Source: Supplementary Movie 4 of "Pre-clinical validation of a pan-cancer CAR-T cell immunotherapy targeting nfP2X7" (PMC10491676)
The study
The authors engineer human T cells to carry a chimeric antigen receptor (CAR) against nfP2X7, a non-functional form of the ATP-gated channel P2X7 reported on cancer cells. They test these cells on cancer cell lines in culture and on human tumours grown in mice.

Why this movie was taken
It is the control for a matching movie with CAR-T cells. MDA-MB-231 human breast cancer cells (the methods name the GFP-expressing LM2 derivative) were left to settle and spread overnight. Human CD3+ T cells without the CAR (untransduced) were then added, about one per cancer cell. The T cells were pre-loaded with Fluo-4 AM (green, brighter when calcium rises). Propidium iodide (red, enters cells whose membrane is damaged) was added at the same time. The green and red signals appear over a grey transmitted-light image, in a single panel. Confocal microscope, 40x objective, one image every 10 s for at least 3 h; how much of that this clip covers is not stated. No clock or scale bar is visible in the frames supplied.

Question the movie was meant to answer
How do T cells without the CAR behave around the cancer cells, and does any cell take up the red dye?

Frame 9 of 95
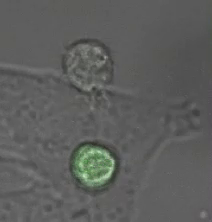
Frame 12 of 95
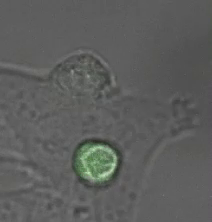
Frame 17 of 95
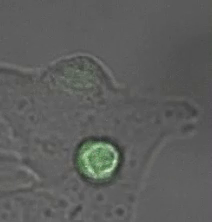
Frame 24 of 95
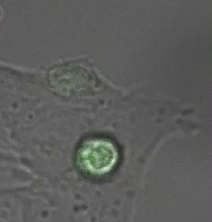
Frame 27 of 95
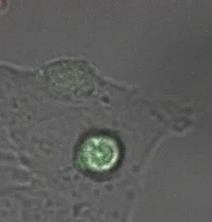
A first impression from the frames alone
A T cell without a CAR appears to be enclosed by the cancer cell's edge, possibly invading beneath it or into it. In the frames the cell is free outside the margin (frame 1), touches it by a stalk (frame 6), overlaps it (frames 9-11), and by frame 12 lies under a smooth arch that joins the cancer-cell edge. Its Fluo-4 and outline are then almost lost (frames 42-57), granules lie across it, and an oval body is outlined again under the arch at frames 84 and 95. T cells are known to squeeze under adherent cells, and cell-in-cell entry of lymphocytes into tumour cells (emperipolesis) is established. Inference: this could be such entry, or cancer membrane wrapping the T cell, rather than ordinary surface contact. It would be CAR-independent and would contrast with a description of little engagement. A T-cell lamella over the margin, or a cancer-cell ruffle after the T cell has flattened, remain alternatives.

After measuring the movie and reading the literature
Control T cell flattens into cancer cell's edge
In one recorded case, a T cell without the cancer-targeting receptor touches a breast cancer cell, collapses from a ball into a flat dome at its edge, and its green dye fades to background; whether the dome's outline is the T cell's own edge or cancer membrane covering it cannot be told from this movie.

Which cell owns the arch cannot be decided here. No membrane dye or z-stack exists, and one test I could run, rim polarity, went against the reading I slightly prefer.

What is seen, in one T cell: a control cell without a CAR hangs outside the margin, touches it with a stalk, then overlaps it as a round, dark-rimmed ball. In one ordinary image step, frame 11 to 12, the ball becomes a low dome with a smooth rim. A dome remains to the end. Its green falls from 5.7 units to background, while a second T cell resting on the cancer cell keeps over half of its own (36 to 20). No lasting red appears in the dome.

The first reader saw the cancer edge closing over the T cell. Against that, the arch appears about 10 pixels inside the T cell's former outer face, whereas a cancer edge would have had to advance 30 pixels in that step. The rim also meets the cancer edge at a faint break that follows the dome: contrast there is below every pre-contact value in 41 of 48 images, but not in seven, including frame 12 when the arch forms. These points suggest two abutting cells, the T cell flattened beside or partly under the margin.

In favour of cover by the cancer cell, the arch is bright outside and dark inside, like the cancer margin, in six of six frames profiled; the round T cell and the second T cell are dark outside. A flattened T cell might acquire the same thin-edge look, but that is inference. At frames 20-26 the rim also stands off from the green body. I put the T cell's own edge at about 45% and cover at 38%. Complete internalisation, as proved for CD4+ T cells in liver cells, is unlikely: no vacuole is seen and the dome stays at the rim. Dye loss does not argue for enclosure, because Fluo-4 is intracellular and a thin cell looks dim. The nearest known behaviour is T cells flattening under endothelium.

In Movie 3 neither of two CAR-T cells formed a dome, but that is another condition; no second untransduced movie exists.

The paper prints both stages in Fig. 5c without comment and says untransduced cells showed almost no engagement or killing. No killing is seen here either; for this one cell, contact persists, or appears to. The value is modest: a caution about scoring a dimmed, flattened T cell as absent, and a lead for two-colour z-stacks.

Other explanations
(1) T cell beneath or draped by the cancer cell: about 38%. For: cancer-like rim profile in 6 of 6 frames, gap at 20-26, contrast loss, flattening; T cells under endothelium look similar (PMC5810271). Against: 30 px jump in one step; broken junction in 41 of 48 images. (2) True cell-in-cell entry: about 5%. For: known for immune cells. Against: no vacuole seen, dome always at the rim, minutes-long timescale; no z-data. (3) T cell leaves, dies or goes out of focus and the late dome is cancer cytoplasm or a ruffle: about 10%. For: dome green equals background from about frame 69, texture cancer-like, cancer-like rim. Against: outline traceable throughout, no lasting red, oval contour at 82-95; display floor hides dim green. (4) Splice or drift artefact: about 2%; ordinary step size, landmarks persist.

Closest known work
Nearest, PMC5810271 (opened, passages): T cells under an endothelial layer flatten, have larger area and move slower. Same: flattening and contrast loss. Differs: endothelium, flow, position proved by interference reflection. PMC7057271 (opened): live CD4+ T cells enclosed by hepatocytes/Huh-7 by lamellipodia or blebs, antigen-independent. Differs: enclosure proved by z-stack and dye exclusion. PMC9016064 (opened): NK and leukaemic cells inside liver cancer cells. PMC3824662 (opened): CD4+, CD8+ T and NK cells inside MCF7/A431. Both differ by proven internalisation. Not opened, abstracts only: PMC11967428, PMC9489212. Left as new: only one example with an unmodified human T cell at an MDA-MB-231 edge, position unproved.

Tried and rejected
Automatic old-margin fit used 7 of 35 points and gave a wrong curve; its 'arch-offset' and 'line' columns are discarded, so whether the old margin persists under the dome is unmeasured. My first version gave the arch as y 48 and stressed breaks only at frames 82-91; the full count is 41 of 48, with 7 failures. The earlier claim that the arch's stronger late contrast shows a separate cell is dropped: thickness or focus could give it. Right-hand break not claimed: slope there lowers the vertical contrast measure. Fluo-4 rises at frames 11 and 20-21 not taken as calcium signals (focus, compressed colour). Green loss as proof of enclosure rejected. Granule tracking across the dome not possible at this resolution. Searches for T cells crawling under tumour cells found no direct match, which does not show absence.

